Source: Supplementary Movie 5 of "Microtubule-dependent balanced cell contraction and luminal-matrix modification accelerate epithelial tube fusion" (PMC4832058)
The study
The authors film living Drosophila embryos in which tracheal branches meet a partner branch and join into one tube. Each branch is led by a tip cell called a fusion cell. They study the roles of the cytoskeleton, cell adhesion and secretion in the joining of paired fusion cells.

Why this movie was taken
It follows myosin II at a dorsal-branch fusion site, with no perturbation described. The esg_FC-Gal4 driver expresses GFP-Zip, a GFP fusion of the myosin II heavy chain Zipper (green). The driver is active in fusion cells and also in peripheral amnioserosa cells, so signal outside the pair is possible. Single panel, confocal time-lapse, one colour. There are 90 frames; the printed label is a frame counter (001/090 to 090/090), not a clock. The frame interval is not stated. The length of the white vertical scale bar is not given for the movie (the related figure uses 10 µm, but this may not be the same bar).

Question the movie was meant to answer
Where is myosin in paired fusion cells, and how do its distribution and the cells' shape behave over time?

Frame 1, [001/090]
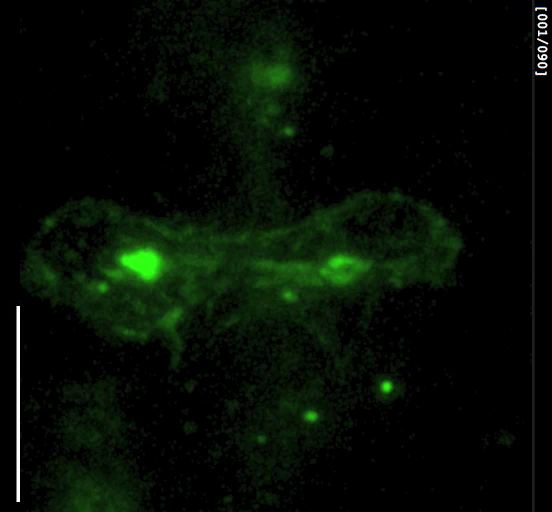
Two dorsal-branch fusion cells, one from each side of the embryo, have met and are preparing to join their branches into a continuous tube. Each fusion cell caps a stalk cell whose lumen ends against it. In tracheal fusion generally, the partners adhere through E-cadherin, assemble a cytoskeletal track spanning both cells, and direct secretion and membrane traffic along it until the two lumens connect. Myosin II pulls on actin filaments, so GFP-Zip shows where contraction could be generated, although driver-expressed protein can exaggerate bright accumulations. The movie tests whether myosin's position relates to how the pair changes shape.

At the start the cells are already in broad contact but still elongated, with rounded outer ends and a narrower shared middle. Myosin lines their cortex faintly and concentrates at one site in each cell: a dense mass in one, a weaker, ring-like accumulation in the other. These are probably the apical surfaces facing the stalk-cell lumens, though no lumen or junction marker confirms it. Fainter strands extend between the sites, consistent with an actomyosin track. The contact itself is not strongly enriched, and no through-lumen can be identified. A short process still projects from one cell; separate signal outside the pair may be amnioserosa or debris.

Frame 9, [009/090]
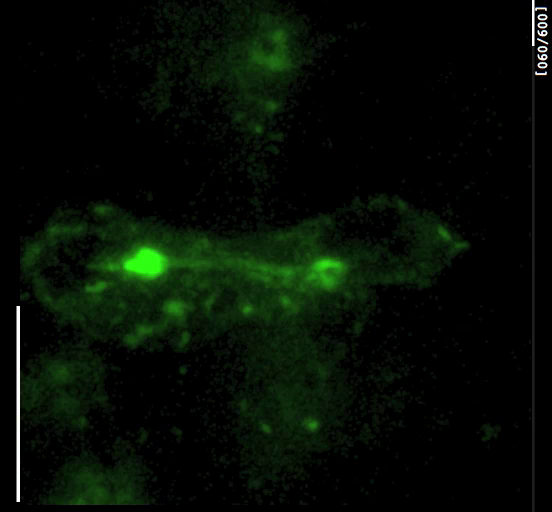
The pair's myosin is organising into a single line linking the two presumed apical sites, and those sites have begun to draw together. The loose strands, at first clearest beside the ring-like site, narrow and by frame 8 run almost unbroken to the dense mass in the partner. The gap between the sites falls by roughly a tenth as the ring becomes more compact. Within the recorded field mostly the ring moves, but structures around the pair drift too, so the share of each partner cannot be fixed.

The weaker cell's outer end does not come in to match, and has even drawn out into a point, so here the site moves inside its cell rather than with it. The dense-mass cell's outer end reaches the limit of the field and cannot be followed. Contraction along the track could be pulling the sites together, but a stalk lumen pushing in behind the ring would look similar, and a small focus change could make the line seem more continuous. The short process has shrunk to a stub, probably because the cell is withdrawing it.

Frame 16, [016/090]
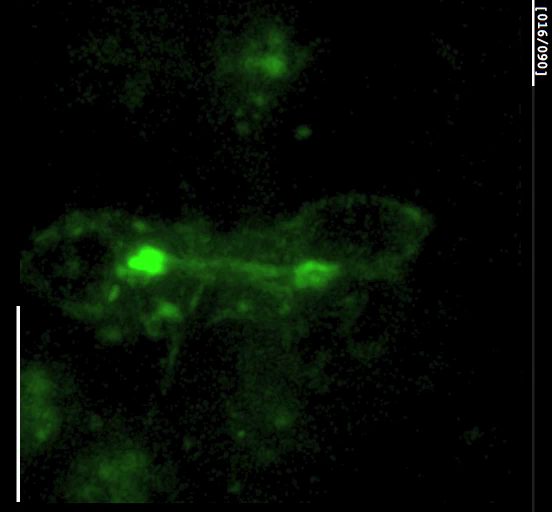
The weaker cell's outer end now catches up with its apical site, shortening the visible pair. That cell keeps its pointed outer end through frame 11, then pulls it in and is rounded by frame 13. Its myosin site draws closer to the partner's more gradually, closing the gap by nearly another tenth as the ring fills in to a compact wedge. By frame 16 the distance from that site to its own outer end is back near its starting value, so the cell has moved toward its partner site first and rear second, much as a migrating cell retracts a lagging trailing edge. The dense-mass cell's outer end still reaches the limit of the field, so its contribution to the shortening cannot be judged.

The linking line persists throughout, so tension along it could be drawing the sites together. The quicker loss of the point suggests a separate step, probably release of a trailing attachment or contraction of the outer cortex, though this reporter does not measure force.

A long, thin process, visible by frame 13, extends sideways from near the dense-mass cell and remains. If it belongs to that cell, exploratory protrusion has not ended after contact; an underlying amnioserosa process is possible.

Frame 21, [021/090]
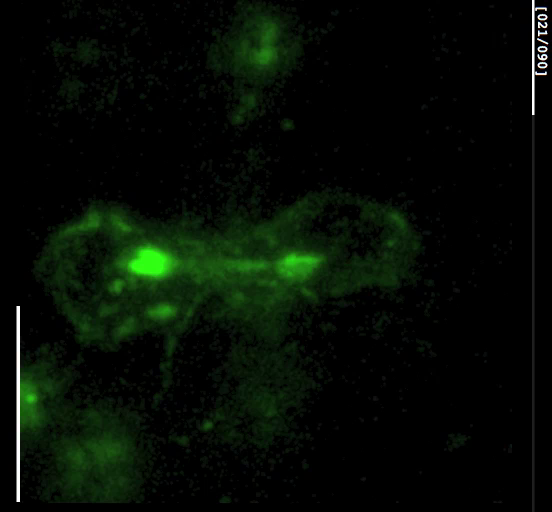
Both fusion cells are now shortening, and the dense-mass cell's outer end pulls clear of the limit of the field by frames 19 to 20, as the cell becomes rounder and deeper across the tube axis. Because that end reached the field limit in most earlier frames, it could have begun to move sooner out of view. A cortical myosin patch on its shoulder strengthens from about frame 18 and is brightest around frames 19 to 20. Local cortical contraction could therefore help round the cell, although the patch may equally collect where the membrane slackens or folds.

The sites keep approaching steadily, narrowing the gap by another tenth or so. The link's loose strands merge into a straighter single line, as expected if the track is under tension, though straightness alone does not prove it. The dense-mass cell's outer end also comes closer to its own myosin mass, so that outer lobe shortens and the two are not rigidly coupled. The thin sideways process persists.

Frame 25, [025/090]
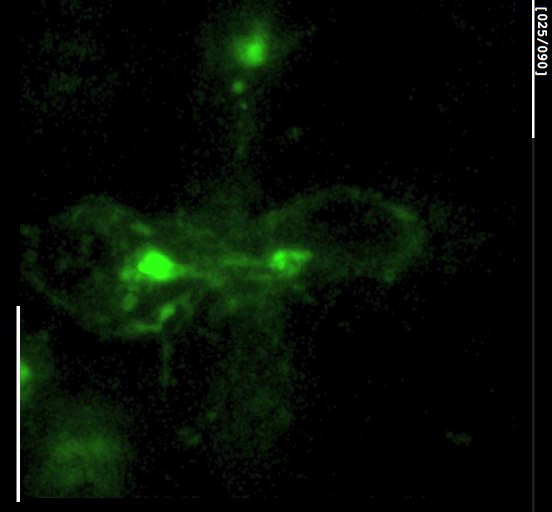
The two apical sites keep converging although the outer ends no longer shorten, which further separates internal traction from whole-cell contraction. The gap closes by roughly another tenth. Both myosin sites now move inward within the field, the weaker one somewhat more, and the dense mass tapers toward its partner from frame 22, as if the track were pulling on it; myosin flowing into the track would look similar. The track itself does not stay a single line. By frame 23 it separates into offset strands, so its straightening was not a lasting state.

The dense-mass cell's outer end spreads outward again from frame 23, back to the limit of the field by frame 25, with faint, patchy cortical myosin, while its shoulder patch fades. Its rounding was therefore at least partly reversible, consistent with a transient cortical contraction. In the same cell, scattered myosin foci join into an arc beside the dense mass, near the base of the sideways process. This is probably local cortical remodelling, perhaps around a membrane fold or compartment, but myosin alone cannot identify it.

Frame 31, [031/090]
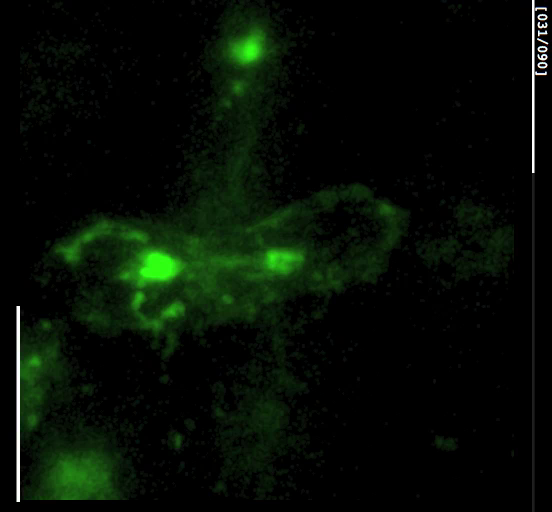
Both fusion cells are shortening again, now faster than their apical sites converge: the visible pair loses about a tenth of its length or more, while the gap between the sites closes by only about a twentieth. The cell with the weaker site draws its outer end in gradually, mostly by frame 28. Its partner's outer end lies at the limit of the field until about frame 28, so its start may be hidden; from frame 29 it clearly retracts, as a cortical myosin patch appears at its outer end and extends into a bright arc along the shoulder. This second recruitment during retraction strengthens the case for pulsed cortical contraction, although myosin gathering on slackening membrane remains possible.

The track regathers into one main line by frame 27, so it alternates between split and bundled states. The dense mass loses its taper, making sustained deformation by the track less likely.

The sideways process withdraws to a stub as the myosin foci at its base join into a hooked, nearly closed loop. Both probably belong to this cell, whose local cortex may be pulling the process in or folding around the retrieved membrane.

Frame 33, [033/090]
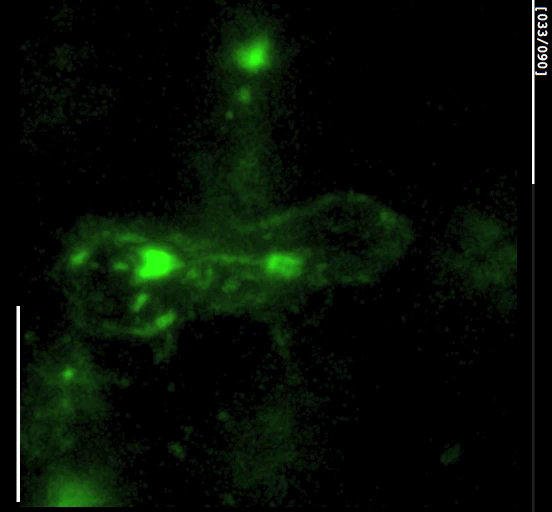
The shortening pauses, and the cortical myosin of the dense-mass cell reorganises instead. The shoulder arc seen during retraction thins and breaks up, leaving a compact focus at the outer end by frame 33, while neither the pair's length nor the gap between apical sites clearly decreases. Loss of the arc as retraction stops fits a pulse of cortical contraction ending, although myosin dispersing from membrane that is no longer slack would look the same.

The hooked loop also opens: its foci separate, and its lower limb becomes a strand along the cell margin, while the process stub remains. It was therefore probably not a stable closed compartment, and remodelling cortex is the better reading.

The dense mass regains its taper toward the track, and its opposite face becomes concave. Intermittent pull against a stalk lumen could shape such a cup, but no lumen is marked. The track persists, with small curved or ring-like myosin outlines now beside it, possibly around membrane compartments or folds.

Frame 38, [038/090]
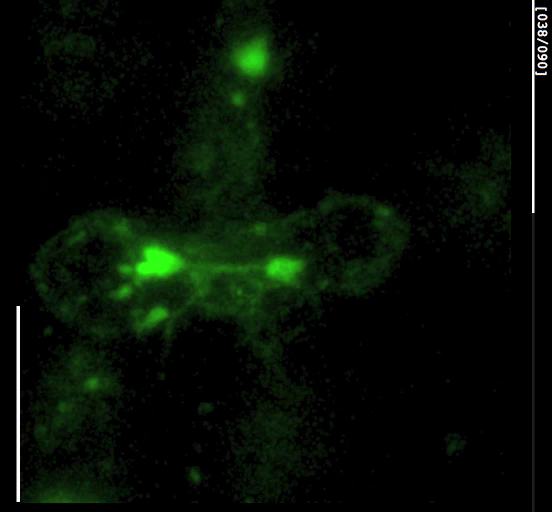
The dense-mass cell relaxes and spreads outward again, so the pair regains roughly a twentieth or more of its length while the gap between the apical sites stays essentially constant. The compact myosin focus at its outer end breaks up from frame 34 and has largely dispersed by frame 36, as that end advances and rounds out under faint, patchy cortical myosin. Two retractions with cortical myosin enrichment have now each been followed by spreading as it faded, which supports reversible contraction. Steady apical spacing suggests the sites are held by something more stable than the outer cortex, possibly the track or the stalk lumens.

The track is a clear single line again by frame 38, with a side strand running toward the cell margin, and the small outlines beside it fade, so they were probably transient. The dense mass's outer face deepens into a notch.

The process stub thins and shortens, while another process near the middle of the pair becomes distinct through frame 36, then fades. Protrusive activity therefore probably continues, though focus could affect such thin structures.

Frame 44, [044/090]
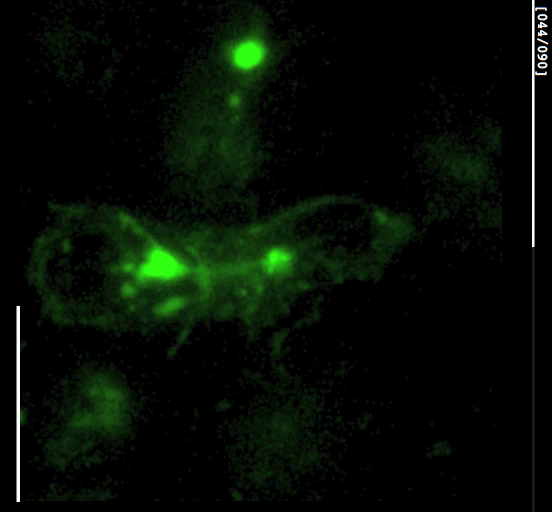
Apical convergence resumes while the outer ends of the cells stay about as far apart, reinforcing that the two are only loosely coupled over short intervals. The gap between the sites closes by nearly another tenth, shared about equally between them within the field, as the weaker site moves inward and compacts and the dense mass advances. The dense mass loses its notch and becomes a wedge pointing at its partner, so the notch was not a lasting imprint of a lumen.

The track broadens and fades as its sites converge. A short transverse band forms where it meets the wedge, probably from the former side strand; this could be a branching actomyosin network or a fold at the cell interface. From frame 40, another strand straightens between the dense-mass cell's shoulder and its wedge, perhaps anchoring the apical site to the cortex, although a membrane edge could look similar.

The weaker cell narrows and its outer end becomes pointed again, suggesting renewed tethering or stretching, while its partner's end becomes blunt. The sideways process lengthens again and the process near the middle reappears by frame 43, so protrusion continues in cycles.

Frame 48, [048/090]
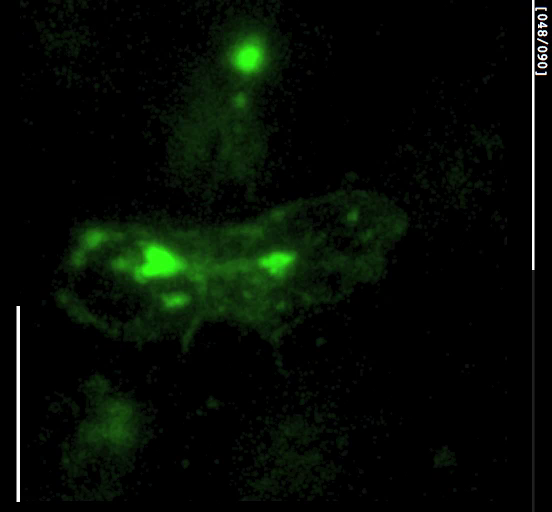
Both fusion cells shorten for a third time while the gap between their apical sites stays essentially constant. The pair loses nearly a tenth of its length, mostly because the dense-mass cell retracts its outer end steadily from frame 45. Its shoulder myosin patch becomes prominent only by frame 47 and occupies two neighbouring foci by frame 48. Since retraction starts before this bright accumulation, the patch may sustain contraction or gather on slackening cortex, but it is unlikely to be the trigger. The weaker cell loses its pointed end by frame 47 and rounds up, so that renewed stretching was also brief.

The straight strand from the shoulder to the dense mass shrinks and disappears without that mass shifting appreciably, so it was not essential for holding the apical site in place. The mass's outer face becomes notched again, while the weaker site elongates along the track axis, consistent with pull, though lumen pressure or focus could contribute. The track persists but stays faint and broad.

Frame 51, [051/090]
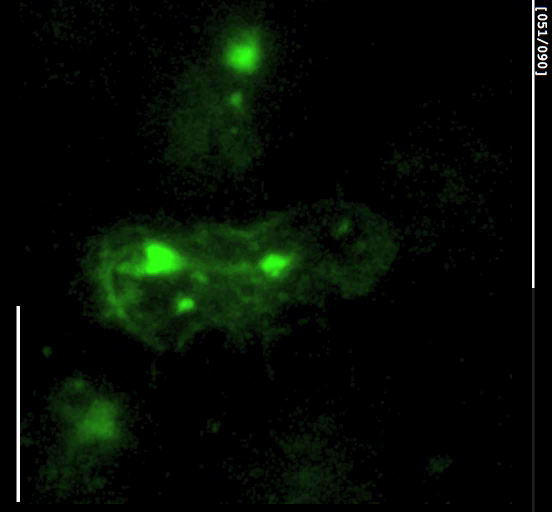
The dense-mass cell continues its third retraction, now with myosin redistributed from two shoulder foci into a continuous arc across its outer end. The foci extend into a curved band by frame 49; by frame 50 it runs from the shoulder to the opposite margin, then moves further inward by frame 51. With only slight retraction of the weaker cell, the pair loses roughly another tenth of its length, yet the apical gap hardly changes.

Because the arc strengthens while the end moves in, it probably sustains cortical contraction. Fainter signal now lies outside it, so part of the cortex may be pulling inward ahead of the cell edge; an overlapping membrane fold or curved surface seen in projection could look similar.

The strand trailing from the dense mass nearly meets the arc, but the mass stays put, so any connection transmits little net movement. The neighbouring myosin focus compacts, the sideways process shrinks toward the cell margin, and the process near the middle fades. The track remains faint.

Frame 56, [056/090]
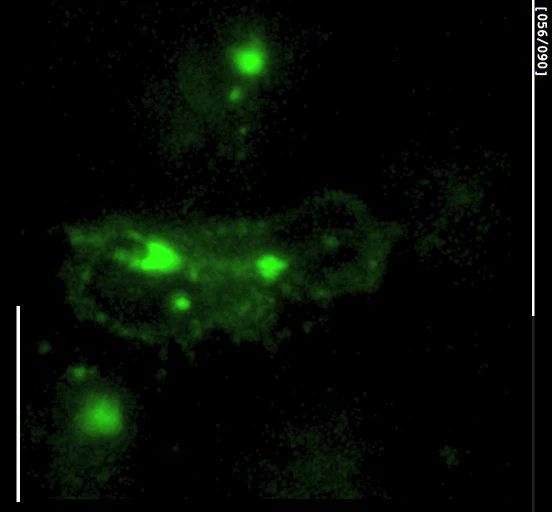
The dense-mass cell relaxes after its third retraction, spreading outward while its cortical myosin disperses. The arc across its outer end breaks into separate segments by frame 53. These fade as the edge advances, leaving a thin, patchy cortical rim by frame 56. Three retractions have now each been followed by spreading and myosin loss, which strengthens the case for repeated, reversible cortical contraction. The cell re-expands with an angular shoulder, probably because one part of its edge is tethered or protruding.

The pair regains somewhat under a tenth of its length, yet the apical gap stays nearly constant, so outer-cortex relaxation does not pull the sites apart. The strand behind the dense mass breaks into beads, then shortens into prongs around a notch, as if the outer apical face were being remodelled. The track is now a broad, diffuse band rather than a distinct cable.

The weaker cell shows a clearer cortical rim around its dark interior and regains a small pointed corner. Myosin-poor interiors in both cells could be nuclei or vacuoles; neither is marked.

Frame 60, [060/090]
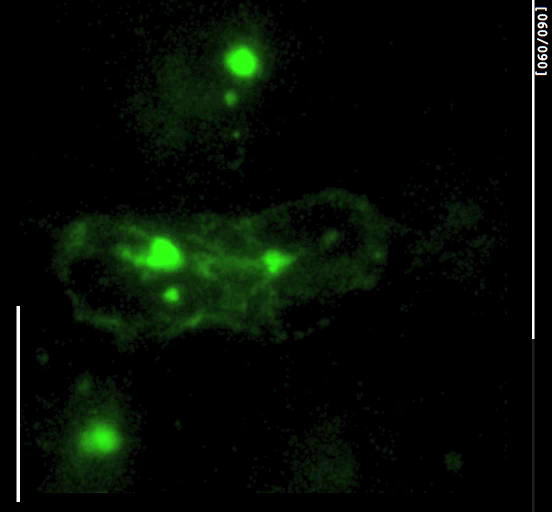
The dense-mass cell finishes spreading after its third retraction, and myosin in the shared middle shifts from a diffuse band toward discrete strands. Its outer end advances until about frame 59, then stops or draws back slightly as a compact cortical patch appears on its shoulder. Earlier patches accompanied retractions, so this may be the start of a fourth, but one frame of movement is too little to tell. The weaker cell rounds off its pointed corner by about frame 58, leaving the pair's length nearly unchanged.

The apical gap also holds nearly steady, so spreading again fails to separate the sites. The track becomes finer and forks near the dense mass. From frame 58 an oblique strand links the weaker site to the side of the pair, and by frame 59 a brighter streak forms along the dense-mass cell's lateral margin. Actomyosin is probably re-bundling into a branched network that connects the track to lateral cortex, though membrane folds could look similar. The small processes along that margin disappear as it smooths, consistent with local cortical tension.

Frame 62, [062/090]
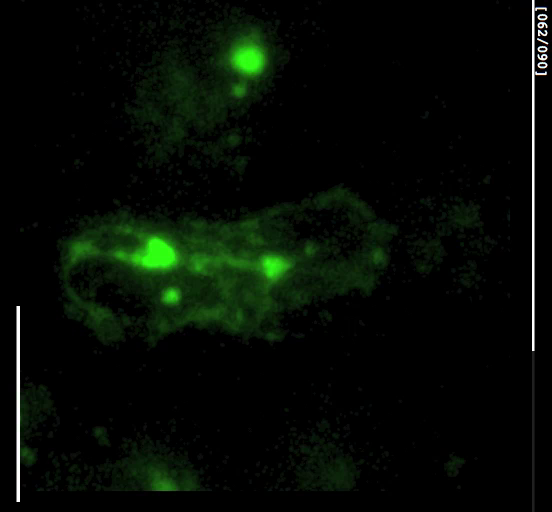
The dense-mass cell's outer cortex reorganises into a continuous myosin arc, and its outer end draws in slightly, supporting the start of a fourth contraction. The shoulder patch breaks into several foci at frame 61. By frame 62 these have gathered into a patch further inward, and a thin arc runs from it around the cell's dark, myosin-poor interior. Fainter signal again lies outside the arc, so inner cortex may be pulling ahead of the edge, although a membrane around a nucleus or vacuole could give the same outline.

The strand behind the dense mass now joins this patch, and the mass shifts slightly outward in the same frame. Tension through that connection could explain the shift, but it is too small and brief to be certain. The apical gap stays about constant. The track regathers toward a single line while the lateral streak broadens and fades, so that bundle was short-lived.

The bright body outside the pair travels independently, possibly debris or a migrating hemocyte.

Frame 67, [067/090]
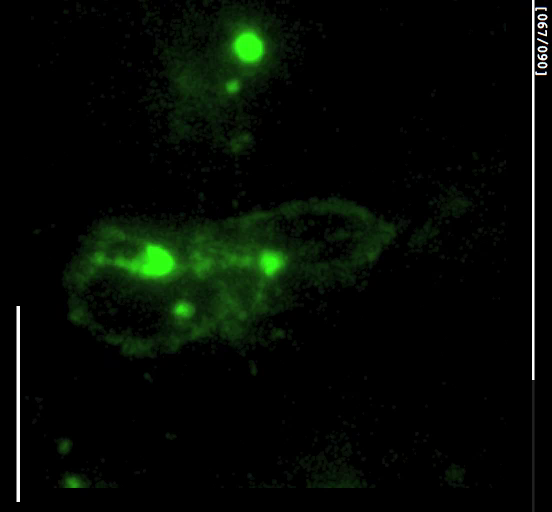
The dense-mass cell completes a shallow fourth contraction and begins spreading again. Its outer end draws in through about frame 65, while the compact shoulder patch persists to frame 64, then fades as the end moves back out by frame 67. This repeats the link between myosin loss and relaxation, but the pair shortens only about a twentieth at most and the apical gap stays constant.

As it contracts, this cell also deepens across the tube axis: the notch in its margin fills, and the inner arc and fainter outer signal become one smooth rim around the dark interior. Internal volume is probably displaced sideways, although a nucleus or vacuole pressing on the cortex could do the same. The round myosin focus moves steadily away from the dense mass along this interior, so it is not fixed to the apical site.

The weaker cell narrows to a point again, its apical site rounds up, and the track turns patchy. A thin process appears at frame 64, then leaves only detached specks, perhaps its tip with an unresolved shaft.

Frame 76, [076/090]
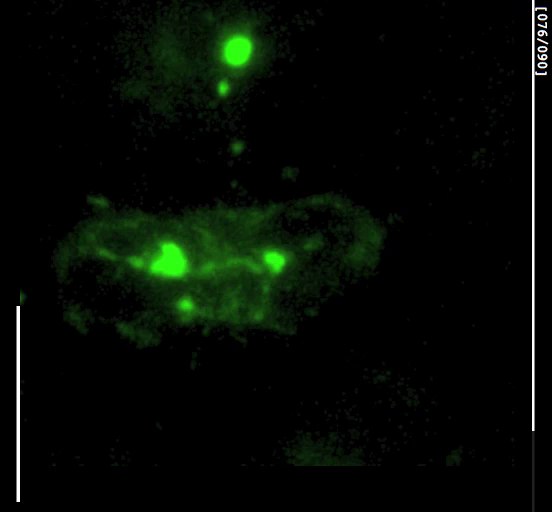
The dense myosin mass now visibly advances toward its partner. It moves steadily inward within the field while the weaker site barely shifts, closing the gap by nearly a tenth. Meanwhile its own cell spreads outward early and stays spread, and the pair's length hardly changes, so this convergence did not need a whole-cell contraction.

The track gathers into a nearly straight line by frame 71, consistent with pulling, then bows by frame 76, so tension is probably not sustained. The forked strand behind the mass resolves into one thin, beaded tail as the mass moves in; it could be a stretched tether or the edge of an advancing stalk lumen. As the mass approaches the round focus, their separation shrinks after about frame 70.

The dense-mass cell's rim fragments from frame 73, while myosin mesh fills the shared middle and strands run from the weaker site to its margin. The waist notch flattens, suggesting the pair is becoming more tube-like in outline. The weaker cell's point rounds off by frame 70, and a small focus beside its apical site appears, then fades.

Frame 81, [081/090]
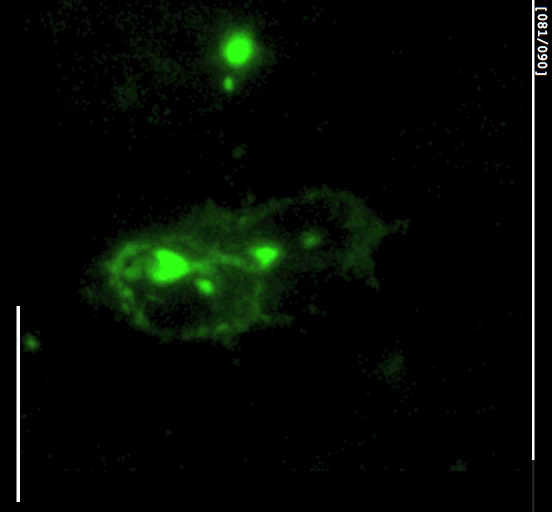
The dense-mass cell contracts a fifth time, deeply, and the pair loses nearly a tenth of its length. Its outer end begins drawing in by frame 77, when the shoulder has brightened only slightly; a bright myosin arc appears there at frame 78 and extends around the end and dark interior by frame 81. This order again suggests that visible myosin accumulation sustains contraction, or gathers on slackening cortex, rather than starting it. Faint signal remains outside the rim, as in earlier retractions.

The apical gap narrows by nearly a tenth in the same interval, mostly from frame 79 as the weaker site shifts inward, so this time outer-cortex contraction and apical convergence coincide. The dense mass barely moves within the field, while its beaded tail shortens and merges with the incoming arc, so the outer cortex appears to close in around a held apical site. The dense mass also tapers toward the track, consistent with pull. The round focus reverses course and approaches the track from frame 79, perhaps carried by cortical flow or displaced by the interior.

The weaker cell's outer edge becomes angular and spiky, and a focus beside its apical site reappears. As its partner rounds, the more tube-like outline is lost, so that was not lasting progress.

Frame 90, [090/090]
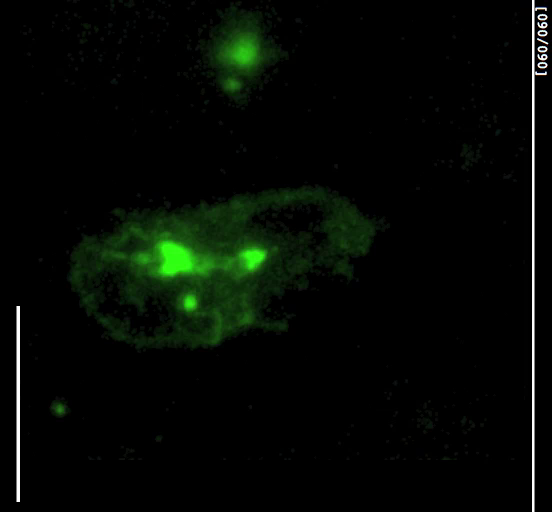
The apical sites make one of their clearest approaches while the dense-mass cell relaxes, so convergence does not require outer-cortex contraction. That cell's myosin arc breaks into foci by frame 83 and mostly disperses by frame 85; the end then spreads under a thin rim, completing a fifth contraction-relaxation cycle. The gap changes little until frame 85, then closes by about 15% by frame 90, as the weaker site moves inward and the dense mass shifts slightly toward it. The weaker cell's outer end also comes in by a similar distance, so that cell moves toward its partner as a whole instead of only relocating its apical site.

The track becomes a short, broad bridge. Both sites are now wedge-shaped, and the dense mass regains a beaded tail, consistent with pull between anchored apical surfaces, though advancing stalk lumens could contribute. The round focus retreats from the track again, so its earlier approach was reversible; the focus beside the weaker site fades by frame 87.

The sites end about 40% of their starting distance apart. They remain separate and no lumen is marked, so the movie shows progressive apical convergence alongside reversible cortical pulses, but not completed fusion.

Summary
Two fusion cells, already in contact, draw their presumed apical sites together through myosin-rich strands while their outer cortex remodels. At frame 1 each cell has one main myosin accumulation, a dense mass or a weaker ring, joined by loose strands. By frame 9 the strands form a line, and by frame 25 the gap has closed by about a third as the ring compacts. Convergence then proceeds in steps, with little change between frames 31 and 41 or 52 and 67, and renewed approach by frames 76, 81 and 90. The sites end at roughly 40% of their starting distance.

The visible pair shortens by about 30%, a minimum because one outer end initially reaches the field limit. Most of that net shortening, about nine-tenths, matches the closing gap: the weaker cell's outer end ends as far from its site as it began. The dense-mass cell's five retractions (about frames 18–20, 28–32, 45–51, 60–65, 77–81) are each followed by spreading, with cortical myosin patches or arcs rising and falling. In tracheal fusion generally, lumens grow along a cytoskeletal track that itself matures into lumen (PMC5028017). Here the sites remain separate, and no completed lumen is shown.

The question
The movie answers this partly. It answers distribution and shape well: myosin concentrates at one site per cell, in changing strands between them, and transiently at the outer cortex, with no lasting enrichment identifiable at the contact. Frames 1, 25, 62 and 90 show the sites converging and the pair shortening; frames 29–38, 45–56 and 77–85 show cortical myosin rising and falling with retraction and spreading. The shape change is therefore net compaction with reversals.

It does not establish that myosin causes this. Force is not measured, apical surfaces and lumens are unmarked, and driver-expressed GFP-Zip may exaggerate accumulations. The study's dominant-negative Zipper movie, captioned as failed contraction, addresses cause more directly. Without a frame interval, rates are unknown.

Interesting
1. Outer-cortex pulses and apical convergence are loosely coupled over short intervals: frames 48–51 shorten the pair with a nearly steady gap, whereas frames 85–90 close the gap during relaxation. Over the whole movie, net shortening and gap closure nearly match, so convergence may set the lasting change and pulses the reversible part. Separate actomyosin pools may act. I am fairly confident of the short-term uncoupling, less of its cause. Laser-cutting the track or outer cortex separately would test it.

2. The dense-mass cell's cortical myosin peaks when its end is most retracted, about two to three frames after retraction is fastest (from frame 30 on); bright patches follow the start of movement at frames 45–47 and 77–78. It may sustain contraction, or gather on slackening cortex. The shallow fourth pulse, with foci already present at frames 60–61, is less clear. Confidence is moderate, limited by frame interval and focus. Faster volumetric imaging with endogenously tagged myosin, plus membrane and Rho-activity reporters, could establish the order.

3. The partners differ in behaviour: the dense-mass cell shows the strong cortical pulses, while the weaker cell lags, catches up and travels largely as a unit. Which partner's site moves more is not settled. Within the field the weaker site covers about 70% of the convergence, but structures around the pair drift the same way, and against one of them the shares are about equal. Different anchorage or expression could explain the pulsing difference, and this is one pair. Comparing many pairs with fixed landmarks and lumen and junction markers, then severing one stalk, would test it.

